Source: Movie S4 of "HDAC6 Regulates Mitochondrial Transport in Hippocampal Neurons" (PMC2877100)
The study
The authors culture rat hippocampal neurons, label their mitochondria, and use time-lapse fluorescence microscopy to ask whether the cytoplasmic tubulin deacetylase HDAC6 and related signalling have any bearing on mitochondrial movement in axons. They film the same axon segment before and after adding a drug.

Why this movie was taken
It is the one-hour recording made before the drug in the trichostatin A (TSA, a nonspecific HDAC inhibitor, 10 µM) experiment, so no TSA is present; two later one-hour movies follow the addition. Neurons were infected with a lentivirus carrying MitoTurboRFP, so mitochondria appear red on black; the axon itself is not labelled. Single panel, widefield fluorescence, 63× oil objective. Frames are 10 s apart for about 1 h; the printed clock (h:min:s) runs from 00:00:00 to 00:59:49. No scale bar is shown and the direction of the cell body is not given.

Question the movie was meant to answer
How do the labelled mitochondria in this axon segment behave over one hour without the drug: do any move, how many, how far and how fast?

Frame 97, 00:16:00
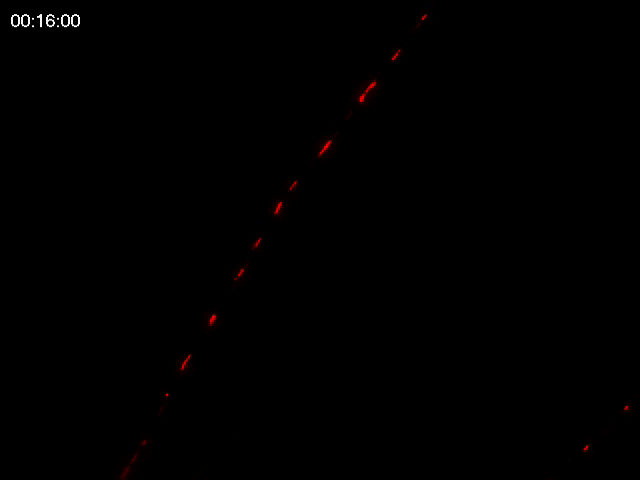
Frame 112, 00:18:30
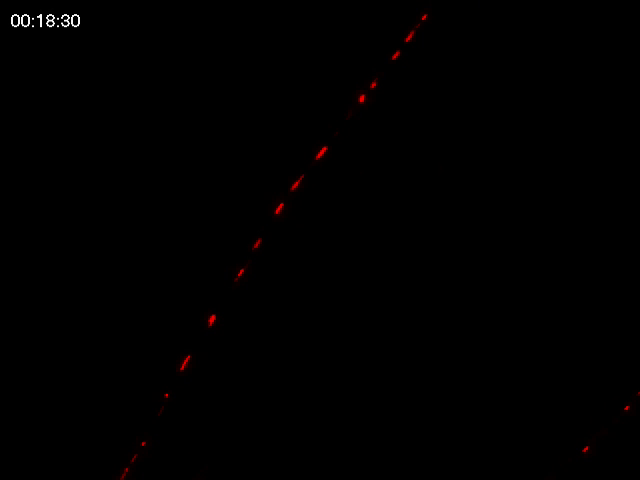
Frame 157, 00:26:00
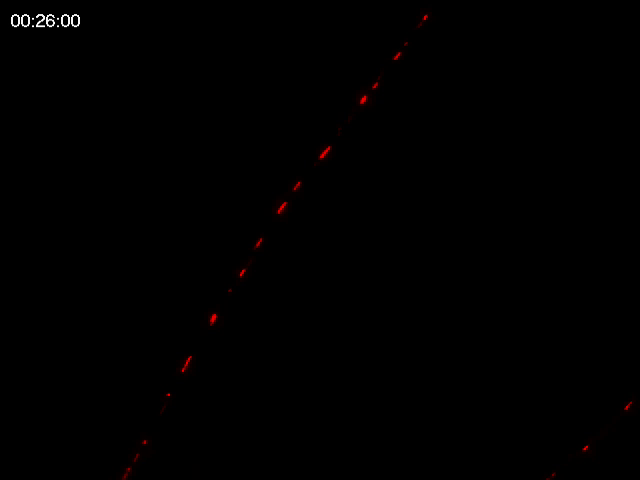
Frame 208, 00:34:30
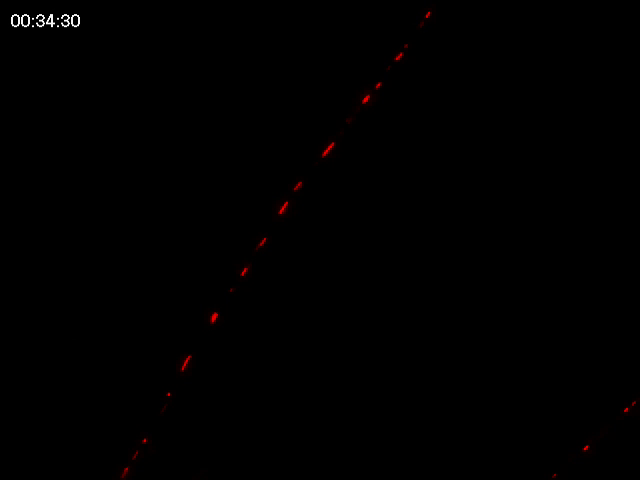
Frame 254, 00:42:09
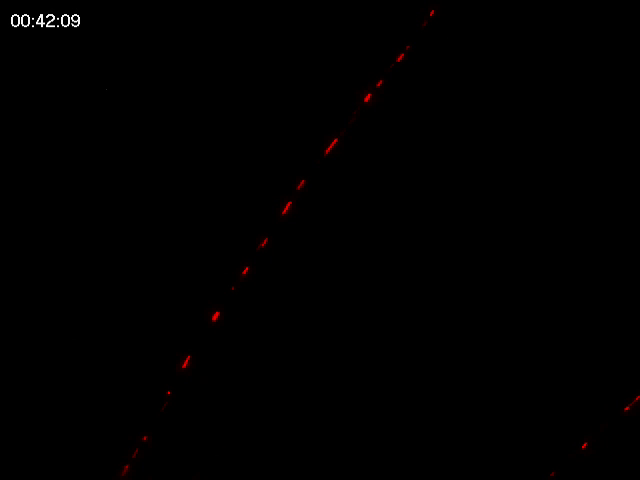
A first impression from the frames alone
Docked mitochondrion seems dragged by a departing traveller, then creeps back to its station. In the frames, the downward traveller leaves the long rod at about 18:30. The rod then sits closer to the next rod down and farther from the one above, by very roughly half a short-rod length, and is temporarily more compact. It stays displaced near 20:30-22:08. Both spacings then drift back gradually and look close to their earlier values by about 35-42 min. Because one gap shrinks while the other grows, shared stage drift does not explain it. Notes 8-11 recorded the initial shift but not the slow return. Inference: the anchor may be compliant, stretching when a motor-driven neighbour pulls and recovering over many minutes, through a viscoelastic link to the cytoskeleton or slow motor activity. Established background: docking is usually described as static anchoring, for example by syntaphilin. An unforced pull and recovery would give a way to read tether mechanics. The shift is only a few pixels and the rod's length also changes, so it needs measurement.

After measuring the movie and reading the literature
Parked mitochondrion shifts when a visitor leaves
In one nerve fibre, a parked mitochondrion really did slide roughly one micrometre in the same minute that a visiting mitochondrion pulled away from it, but this was one of four such departures, parked mitochondria elsewhere also jump without a visitor, and its slow drift afterwards went past its starting place, so an elastic tether is not shown.

Mitochondria parked in axons are usually treated as fixed posts. The first reader thought one was tugged by a departing visitor and then crept back, as though on a stretchy tether. The shift is real in one event. A rule, a cause and an elastic return are not shown.

First, what went against the idea. Of four departures that could be scored, only this one carried the parked rod along; two other rods in this movie and one in S5 stayed. Parked rods elsewhere make fast steps too: 7 of 21 rods in two other untreated movies cross the same 3 px criterion at least once, some through splits or merges, but one inspected rod in S7 steps 7 px with no visitor. Over ten minutes this rod moves no more than another in its own movie. Matrix labelling and anchor perturbation, needed for the mechanism, are impossible here.

What is seen is nevertheless clear. A mitochondrion travelling down the axon is absorbed at the rod's upper end; minutes later a thin extension is drawn from the lower end and separates. Within that minute both edges of the rod advance in the traveller's direction by 5-7 px. Neighbours do not move, and faint landmarks close to the rod do not follow it. It is the only one of twelve tracked rods here with such a fast step. The inferred size is 0.5-1 um, depending on baseline: +7 px from the merged object, +3.4 px from just before contact.

The rod then drifts upward, passes its starting place at about 38 minutes, and ends about 4 px beyond. Fits forced to return to the old position are poor; a line, or a relaxation to a different rest point, does better. Drifts as large occur without visitors in S7 and S15.

My reading, at about 55%, is temporary joining with traction at separation, then ordinary wandering. Chance coincidence (about 22%) and remodelling of a merged body remain serious. Fusion, motor force and anchor compliance are untested.

The source paper counts movers and speeds and does not discuss parked mitochondria; Figure 1B plots this movie too compressed to show the step. Joining and separation of moving and stationary axonal mitochondria is established (PMC4705540). What is left is one measured displacement at separation. PMC2771091, an obvious place to look, could not be opened.

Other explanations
1. Coincident spontaneous step of a wandering rod: about 22%. For: contact-free fast steps in other untreated axons, one of 7 px; the other 3 scorable departures show no drag; earlier creep. Against: the only true fast step among 12 rods in this movie falls in the minute of extension and separation, in the same direction. 
2. Redistribution or identity change: a merged body divides at a new place, so part of the shift is remodelling. About 12% as sole cause, likely as a contributor. For: the immediate baseline is a merged object; against the pre-contact rod the lower edge gains only about 2 px and the upper about 5. Against: both edges gain 5-7 px together in frames 105-112. Needs photolabelling. 
3. Compliant anchor with viscoelastic recovery (the first reader's idea): about 10%. For: drift is opposite to the step, and a free exponential fits the full hour better than a line. Against: overshoot, no plateau at the old position, comparable drifts without visitors. 
4. Stage drift or local axon bending: about 1% for the step (neighbours 0.0 px; nearby faint landmarks stay). A shared drift of about 6 px later was subtracted; it could contribute slightly to the slow phase, and the upper landmark did creep 3 px early.

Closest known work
Nearest, opened: PMC4705540 (passages plus the first part of Results). Drosophila larval axons; 27 of 35 fusion/fission events were between stationary and moving mitochondria, including combined fusion and fission like kiss-and-run, validated by photobleaching. Same: a mover joins and leaves a parked mitochondrion. Left as new: one measured bodily displacement of the parked one at separation, and its later drift, not found in the passages read. 
PMC4798454 (opened; abstract): in cultured neurons fission typically follows fusion and one contact in 14 leads to fusion. Displacement not mentioned. 
PMC2771091 (Liu 2009, kiss-and-run and motility): tried, not in the open collection, so untested; it may describe pulling. 
Not opened, openings seen only: PMC4674899 (imposed elastic tether on axonal endosomes), PMC4930613 and PMC6751374 (syntaphilin anchoring or docking), PMC13131845 (model of mitochondrial collisions and jamming).

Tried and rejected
Stage drift or bending for the step: rejected. One end only shortening: rejected for frames 105-112, less clear against the pre-contact rod. Return to the old station as an endpoint: rejected. Rule for visited rods: rejected, 3 of 4 scorable departures without drag. 
Measured but not scored: S5 rod L, S2 rod near 258, S2 rod near 10 and S1 rod 265, because of splitting, tracker jumps or the field edge. S5 rod J looked like a contact-free step and return, but a small piece splits off, so it was dropped as a control. The scans in checks include merges, splits and swaps; I relied on inspected kymographs for controls. 
Correction to my first version: movies were mislabelled there; the TSA first-hour movie is S5 and the tubacin first-hour movie is S2. The first version also said this rod stood out in the 10-minute scan; it does not (3.7 against 3.9 px for rod A), and it omitted the -6.5 px landmark window, now explained by a check.

